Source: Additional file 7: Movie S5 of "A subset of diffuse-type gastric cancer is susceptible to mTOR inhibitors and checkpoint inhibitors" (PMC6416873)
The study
The authors grow tumour cells from patient-derived xenografts of diffuse-type and mixed-type human gastric cancers in primary culture, describe how they grow, and test drugs on them. Established gastric cancer cell lines are used for comparison.

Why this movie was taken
It is part of the basic description of how the cells look in culture; companion movies show three xenograft-derived cultures and another established line, MKN45. Here the cells are NUGC-4, a human line established from a diffuse-type gastric cancer. No drug treatment is mentioned. Single panel. No fluorescent marker is described and the paper does not explain the green colour; related still images are phase contrast, so it may only be the tint of the illumination, but this is not stated. The culture medium, culture age, frame interval and whether playback is real time or time-lapse are not given. The scale bar is in a separate figure and its length is not known here.

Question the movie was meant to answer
How are NUGC-4 cells arranged in the dish, and how, if at all, do they move over the recording?

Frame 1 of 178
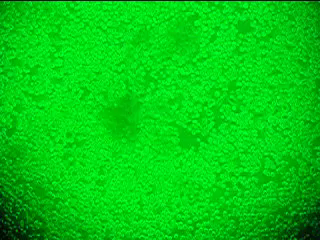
NUGC-4 cells cover most of the dish as a crowded, nearly continuous population, interrupted by small cell-free gaps. Many show up as small, rounded, separately outlined bodies with refractile rims, most clearly beside the gaps. I see no glands, ordered epithelial islands or spread, elongated cells, though fine protrusions would be lost at this magnification. The larger blurred dark patch near the centre is ambiguous: it could be a cell clump above the focal plane or something in the optical path.

Diffuse-type gastric cancers are known for weak cell-cell cohesion, often through impaired E-cadherin junctions or altered RhoA signalling, so their cells infiltrate stomach wall singly or in small groups. The separate, rounded outlines fit that behaviour, but rounding could also reflect crowding, weak attachment to plastic, mitosis or dying cells, and this movie reports no junction protein. The contrast looks refractive, so I do not read the brightness as gene expression.

The recording asks whether these cells stay put, crawl or drift. Anchored cells should hold their neighbours, crawling cells should exchange them and reshape the gaps, and loose cells should be carried together by the medium. One frame cannot yet tell whether they are attached.

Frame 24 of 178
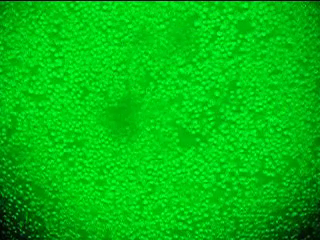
The NUGC-4 cells stay where they are over this interval. The gaps beside the central clump-like patch and near the upper edge keep their positions and general outlines, and I see no cells streaming past one another or moving in to close them. The population is therefore neither drifting together nor rearranging on a visible scale. This fits attachment to the dish, but cells merely settled in still medium would look the same, and with no frame interval slow crawling remains possible.

What changes is that the cells' refractile rims turn gradually, across the whole field, into compact bright spots. This is most likely a focus change rather than simultaneous rounding, death or gene activation. It is still informative: a thick, rounded cell acts as a small lens and gathers light into a spot, whereas a thin, flattened cell does so weakly. The cells are thus probably domed or spherical, supporting the earlier reading of poorly spread cells, without showing whether their junctions are weak.

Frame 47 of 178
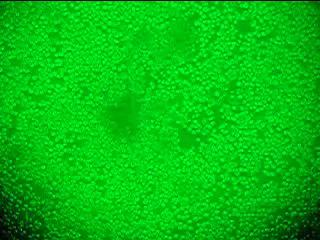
The NUGC-4 cells again hold their places. The small gap beside the central dark patch and the one near the upper edge keep their positions and outlines, and I see no cells crossing them, swapping neighbours or drifting together. The bright spots that had formed over the cells fade within a few frames into a finer, lower-contrast texture, then separate cell outlines partly return by about frame 36. A second, single-step sharpening at frame 46 is probably a refresh of the recording, not a change in the cells.

A change that runs back and forth across the whole field without moving any cell supports the focus explanation: cells that were rounding up to divide or dying would not be expected to reverse together. The cells stay densely packed and individually outlined, with no sign of flattening into a smooth sheet. This stability remains compatible with attachment or with cells resting in still medium, and crawling shorter than about a cell width would be hard to see here.

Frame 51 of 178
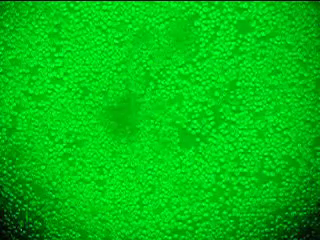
The NUGC-4 cells did not visibly change. Individual rounded cells bordering the gaps on the less crowded side keep the same neighbours throughout, and no cell enters a gap, divides or detaches. In the last frame their bright centres soften slightly, mostly along one axis and across the whole area. This looks like the dish or stage beginning to slip by a small fraction of a cell width, not a change in cell shape.

The interval is only four frames, so it adds little against slow crawling. Until that last frame the cells are not being jostled or carried by the medium. That cannot separate cells held by adhesion to the dish from cells lying loosely in undisturbed medium; only a flow or a knock to the dish would tell them apart.

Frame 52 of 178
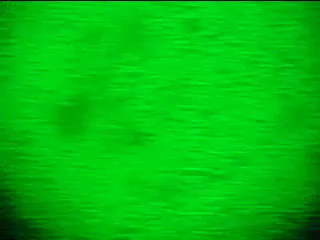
The NUGC-4 cells are probably being carried past as one population because the dish or stage was moved, not crawling. Every cell smears into a streak along the same axis, while the central dark patch, the gap beside it and the gap near the upper edge shift sideways by about the same distance and keep their spacing. Crawling cells would head in different directions, and loose cells swept by medium would usually shear past one another and deform the gaps. A single blurred frame cannot exclude brief slipping of individual cells.

The dark patch travels with the cells while the shaded corners stay put, so it belongs to the culture or the dish, which weakens my earlier suggestion that it lay in the optical path.

The streaks are a substantial fraction of the shift, suggesting near-continuous video. If so, the earlier stillness may span only seconds and says little about crawling, which usually takes minutes to hours. Whether cells lag or rock once the movement stops would be a better test of their attachment.

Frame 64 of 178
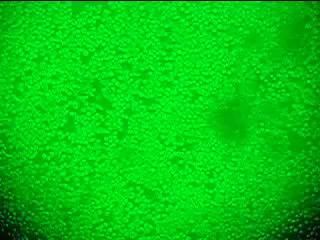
The NUGC-4 cells ride with the dish as one population and stop with it, which favours their being held to the plastic or to each other. The dish or stage carries a neighbouring area into view by about two-thirds of a field, halts, then travels back the other way past the starting point. After a last slip of about 1% of the field as the movement ends, the layer stays fixed through the halt, and I see no cells lagging, rocking or drifting on. When the dark patch returns, the gap beside it lies at about the same distance and direction as before. Cells floating freely would probably have been scattered, although settled cells wedged together by crowding could also resist such gentle movement.

Both newly seen areas show the same organisation: dense, rounded, separately outlined cells with irregular bare gaps and no glands. Poor spreading is thus not peculiar to the first field. The cells may therefore adhere to the dish while remaining weakly joined, but junction strength is not tested here.

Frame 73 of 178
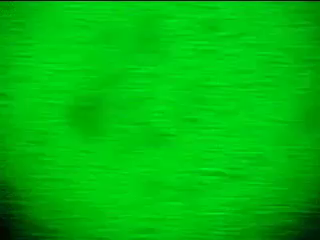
The NUGC-4 cells sit still through most of this interval, then are carried off together as the dish or stage moves again. During the pause, the irregular gaps keep their shapes, and the distinct rounded cells beside the dark patch keep their neighbours. None roll into a gap or keep drifting after the previous move.

The blurred dark patch and the fainter shaded area are different: they rock together along the direction of travel by up to about 0.5% of the field, less than a cell width, mostly in the first frames, while the layer around them stays fixed. This suggests that both are raised above the layer and that the medium is still moving. Either they sway while held at their bases, or their shadows shift as the sloshing liquid bends the light. Cells that stay put under moving medium are a little more likely to be attached, although flow close to the plastic is weak and crowding could also hold them.

In the last frame, every cell smears along one axis, and the patch and the shaded area shift with the layer. The blur hides cell borders, so brief slippage of single cells cannot be excluded, and nothing here shows active crawling.

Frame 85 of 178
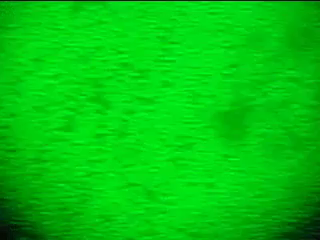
The NUGC-4 cells are carried about three-quarters of a field from the previous halt, rest there, then are carried back, and the layer holds together throughout. During the halt they are packed as compact, rounded bodies, and the irregular bare gaps, including one edged by a few bright refractile cells, keep their outlines. I see no cell roll in, detach or exchange neighbours. This area lies between two already seen, so it does not extend the sampled part of the dish. Its value is as a return visit: the cells match the earlier view, so the intervening back-and-forth movement did not rearrange them on a visible scale.

When movement resumes, widely separated gaps shift the same way by nearly equal distances. The dark patch then comes back into view with the fainter shaded area at about the earlier distance and direction, so both survived the reversals in place, which favours attached clumps over floating debris.

Stopping and reversing without any lag in the layer modestly favours adhesion, but the pause is probably too short to reveal crawling, and blur hides any brief slippage.

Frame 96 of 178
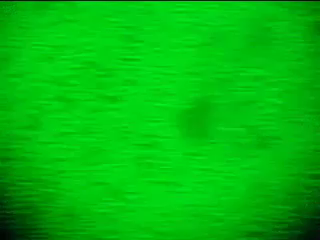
The NUGC-4 cells again stop and reverse with the dish as one layer, with no sign that any are crawling or loosening. They come to rest as soon as the movement ends. During the halt the irregular gaps keep their outlines and the compact, rounded cells around them keep their neighbours, and none roll, lag or detach. In the final smeared frame, the gaps and the dark patch have shifted together by about the same distance relative to the previous frame.

The dark patch does not come to rest so cleanly. It shifts back and forth by about a third of a percent of the field for several frames while the cells around it stay fixed, as at an earlier halt. That fits a raised body swaying, or its shadow shifting, while the medium settles. The layer therefore rests under liquid that is probably still moving, which slightly favours attachment over loose settling.

The pause adds something else about the patch: individual cells show faintly through its edges, so the layer continues at least partly beneath it. It is therefore not simply a bare hole. A loose-edged cell clump or debris held out of focus above the layer is likely, but its makeup is not resolved.

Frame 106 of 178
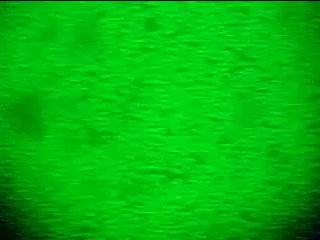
The NUGC-4 cells again behave as a passively carried layer: the dish or stage takes them rather more than half a field, stops, then starts back the other way. At rest the layer does not shift, and the rounded cells bordering the wedge-shaped gap keep their neighbours. The dark patch, that gap and the fainter shaded area keep nearly the same spacing before and after the trip, which further supports clumps or debris held to the layer.

The halt also shows the gap edges more clearly. They are ragged, with single cells and short rows jutting into bare plastic. In cohesive epithelia, junction-linked actin tension often smooths a free margin, so these edges fit weak cell-cell tension, though uneven seeding or incomplete growth could produce them too. No cell advances into a gap, but the pause is probably too short to test crawling.

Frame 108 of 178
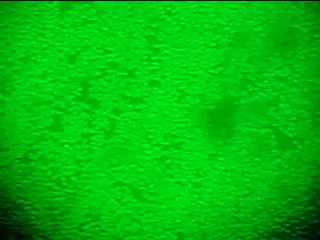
The NUGC-4 cells are still carried passively as one layer, now slowing as the dish or stage decelerates. The dark patch, the wedge-shaped gap beyond it and the fainter shaded area all travel the same way. They cover roughly a third of the field in the first step and about a quarter in the second, with nearly constant spacing. The streaks shorten in the last frame, and compact, separate cells begin to reappear.

Slowing is a useful moment because cells this small have almost no inertia of their own. What could displace a loose cell is medium that keeps moving after the plastic slows. I see no group running ahead of the others and no gap closing, which again modestly favours attachment, though residual blur could hide slips of about a cell width.

The trailing side shows many small, irregular gaps among the crowded cells, so coverage is patchy there too. Nothing here tests active crawling.

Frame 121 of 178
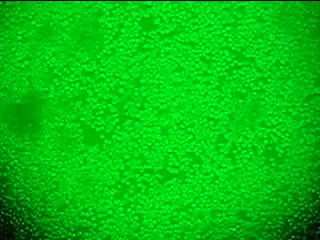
The NUGC-4 cells ride to a halt with the dish, rest, then are carried back the other way by more than half a field, again without visible rearrangement. During the rest, the small ragged gaps on the trailing side keep their outlines and the cells around them their neighbours, and none rocks or drifts. The dark patch and the fainter shaded area do rock, together and along the direction of travel, by about half a percent of the field at first and less as the rest goes on. Two separate bodies swinging in step over a still layer point to a shared cause, most likely medium still moving after the stop. This repeats the case for adhesion, or for settled cells wedged by crowding, and the pause is probably too short to reveal crawling.

The rest also shows the cells' shape more clearly: many are compact, some ring-like with a bright rim and darker middle, of broadly similar size. Mitosis is now an unlikely general explanation for the rounding, because in unsynchronised cultures usually only a few percent of cells are dividing. Poor spreading is probably their ordinary state here, though weak attachment, crowding or poor health could each contribute.

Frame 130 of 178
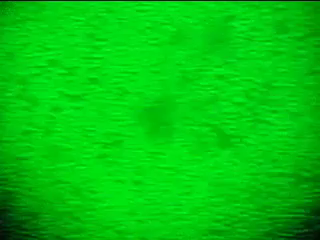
The NUGC-4 cells rest as a still layer, then are carried off together by about 40% of the field when the dish or stage moves again. At rest, the wedge-shaped gap keeps its ragged outline. Beside it, a short curved row of refractile, rounded cells stays in place, and none of these cells rolls into the bare space although nothing blocks that side. Crowding cannot fully hold cells at an open margin, so this slightly favours attachment to the plastic, though settled cells in still medium would also stay put.

This start is gentler than the earlier ones: speed builds over three frames to only about half the earlier peak, so it would drag loose cells less and is a weaker test. The dark patch, the wedge-shaped gap and the fainter shaded area keep nearly the same spacing, so no large group is left behind. The streaking hides slips of single cells. I see no crawling, but the rest is probably too short to test it.

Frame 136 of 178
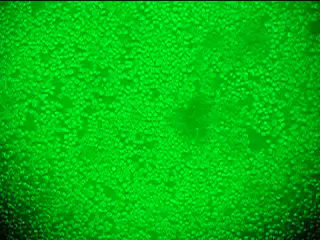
The NUGC-4 cells stop with the dish and then rest as an unchanged layer. After a further shift of about a tenth of the field, separate cells are sharp again by the next frame. From then on, the wedge-shaped gap and the cells around it hold their places, and no cell visibly drifts, rolls or swaps neighbours. The dark patch and the shaded area rock together only faintly, less than after the faster moves, which fits a weaker stir of the medium. This repeats the modest case for attachment, and the rest is probably too short to test crawling.

The pause says more about why the cells are round. Between the dark patch and the wedge-shaped gap the population is looser, with bare spaces between small groups, yet the cells there are as compact and bright as those in the crowded area, or more distinctly so. Many adherent epithelial cells flatten and extend lamellipodia when given free plastic. Crowding alone is therefore an unlikely cause of the rounding. Weak spreading on the plastic is more probable, though poor health remains possible and thin protrusions would be missed here.

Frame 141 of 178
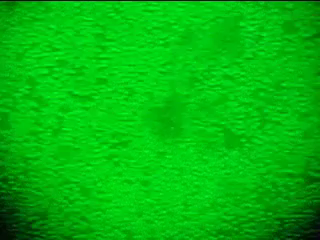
The NUGC-4 cells rest as an unchanged layer, then are carried off together when the dish or stage moves again. During the rest, the compact, rounded cells in the looser area between the dark patch and the wedge-shaped gap keep their neighbours, and none spreads, rolls or crosses bare plastic. In the last frame all the cells smear along one axis, while the dark patch, the wedge-shaped gap and the fainter shaded area shift the same way by about a twelfth of the field, with nearly constant spacing. This is passive transport again, and the smearing hides slips of single cells.

The pause is probably too short to show either crawling or spreading, so the lack of flattening here does not establish a fixed trait. One alternative missing from my last note is recent plating: many adherent cells stay round for hours after seeding, and the culture age is not given. Weak spreading remains plausible, but unproven.

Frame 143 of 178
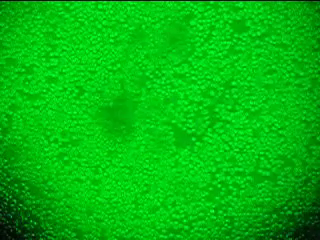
The NUGC-4 cells are carried passively as one layer while the dish or stage slows, with no visible crawling or loosening. The dark patch, the wedge-shaped gap and the fainter shaded area move together by about an eighth of the field, then by only about 3%, keeping their spacing to within roughly a cell width. As the streaks shorten, the same compact, separate cells reappear.

Medium still moving after the plastic slows would push loose cells at the trailing margin of the wedge-shaped gap into the bare space. That gap stays open, with rounded cells still along that edge, which again modestly favours attachment.

I should temper this recurring argument, however: viscosity makes medium close to the plastic move almost with it, so cells lying on the bottom feel only weak drag. These gentle moves argue against free-floating cells better than they prove firm adhesion.

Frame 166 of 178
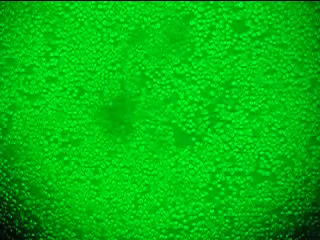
The NUGC-4 cells come to rest and then stay put as an unchanged layer. The last smearing clears into compact, separate cells within a few frames. After that, the wedge-shaped gap, the dark patch and the fainter shaded area hold their positions. In the looser area beyond the wedge-shaped gap, a small group of bright, rounded cells keeps its place at the edge of another bare patch, with no cell spreading or crossing into it.

This is one of the longer rests, but it adds little about adhesion: cells this large barely diffuse, so a loose cell lying on the plastic would look just as still. It says more about suspended cells. Floating cells usually drift with slow currents in the medium, and I see none passing over the layer, so the visible population is probably all on the bottom, although cells well above focus would be missed. Slow crawling remains untested.

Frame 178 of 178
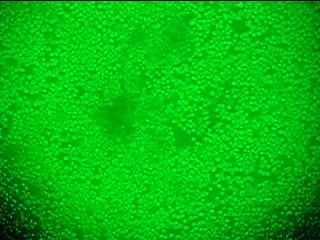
The NUGC-4 cells end the recording at rest, with no visible change. The bright, rounded cells at the edge of the bare patch beyond the wedge-shaped gap keep their neighbours and spacing, and no cell spreads, divides, detaches or closes a gap. This extends the previous rest without adding a new test of adhesion or crawling.

Over the whole movie, these cells form a crowded but patchy layer of compact, separately outlined bodies, with no glands or smooth-edged islands. Every displacement I could identify was passive. The layer travelled and stopped with the dish or stage, and after nine back-and-forth moves each part of the field lies within a fraction of a cell width of its earlier place in the layer. The dark patch and the fainter shaded area also rocked slightly over the still cells after the faster stops, which suggests raised bodies in medium that was still moving. That argues against a free-floating population and suits cells at least loosely attached to the plastic. The separate outlines fit the weak cohesion known in diffuse-type cancers, but junction strength was never tested. Crawling also remains open, because the recording may span only seconds.

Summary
NUGC-4 cells form a crowded, patchy layer of compact, separately outlined cells, with ragged bare gaps and no glands or smooth-edged islands. Frame numbers are the only times available.

In frames 1–51 the layer stays still. Gradual, partly reversed, field-wide changes in cell brightness suggest refocusing of domed or rounded cells. From frame 52 the layer makes nine moves along one axis, reversing each time until the last, a roughly 11-frame rhythm that looks like deliberate movement of the dish or stage. It rests at about frames 55–59, 65–71, 75–82, 87–94, 99–105, 109–116, 121–127 and 132–139. Most moves cover two-thirds to a whole field; the last covers a quarter. The cells then rest from about frame 143 to 178.

The layer ends about 1.5% of a field from its starting position, and after alignment every part lies within a fraction of a cell width of where it was. It therefore kept its arrangement, probably by attachment to the plastic, though settling and crowding could contribute. After the faster stops the dark patch and the fainter shaded area rock together by up to about half a percent of the field while the layer stays fixed. They are probably raised bodies in medium that is still moving. Weak cell-cell cohesion, known in diffuse-type cancers, fits the separate outlines but was not measured. I saw no crawling, division or detachment.

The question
The movie answers the question partly. It shows arrangement fairly clearly: frames 1, 136 and 178 show a dense but interrupted population of rounded, individually outlined cells.

For movement, it shows collective displacement without rearrangement, plus slight rocking of the raised dark bodies. Frames 52 and 106 catch the displacement as streaks along one axis, and frames 1 and 178 show the same landmarks almost back in place. This argues against independently floating cells. With no visible mark on the plastic, I cannot strictly exclude a coherent mat sliding over it, although the repeated stops and returns favour dish or stage movement. The companion movies of HGC-3, HGC-18, HGC-20 and MKN45 use the same back-and-forth movement and are captioned as showing kelp-like structures, so this movie was probably moved to show whether such structures are present and sway. Crawling is unanswered because the frame interval is unknown and the recording may span only seconds.

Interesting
1. Cells stay compact beside bare plastic, including in the looser area near the wedge-shaped gap (frames 136 and 178). Crowding alone therefore probably does not explain the rounding. Weak integrin-based spreading, recent plating or poor health could. In other work NUGC-4 cells attached to collagen IV, laminin and fibronectin within 30 minutes, most strongly to collagen IV (PMC544579), so the surface may matter. Confidence is moderate. Hourly imaging after sparse plating on plastic, collagen IV and laminin, with actin, paxillin and viability staining, would separate these explanations.

2. The dark patch rides with the layer, cells show faintly through its edges at the halt before frame 96, and it rocks in step with the fainter shaded area after stops, most clearly at frames 109–113. Separate dark structures in the HGC-3 movie also rock in step. The NUGC-4 patch could be a small counterpart of the kelp-like structures, a cell clump held at its base, or trapped debris; part of the rocking could be light bent by the sloshing medium. Confidence is moderate that it is raised and held, low that it is made of cells. Focusing upward, confocal stacks with nuclear and viability dyes, and a sealed, fully filled chamber without a free liquid surface would test this.

3. Gap margins are ragged, with cells jutting singly or in short rows. This could mean little junction-linked actin tension, or simply uneven seeding. Confidence is low. E-cadherin, α-catenin and actin staining, a dispase sheet assay and scratch-wound time-lapse over hours could distinguish these explanations.

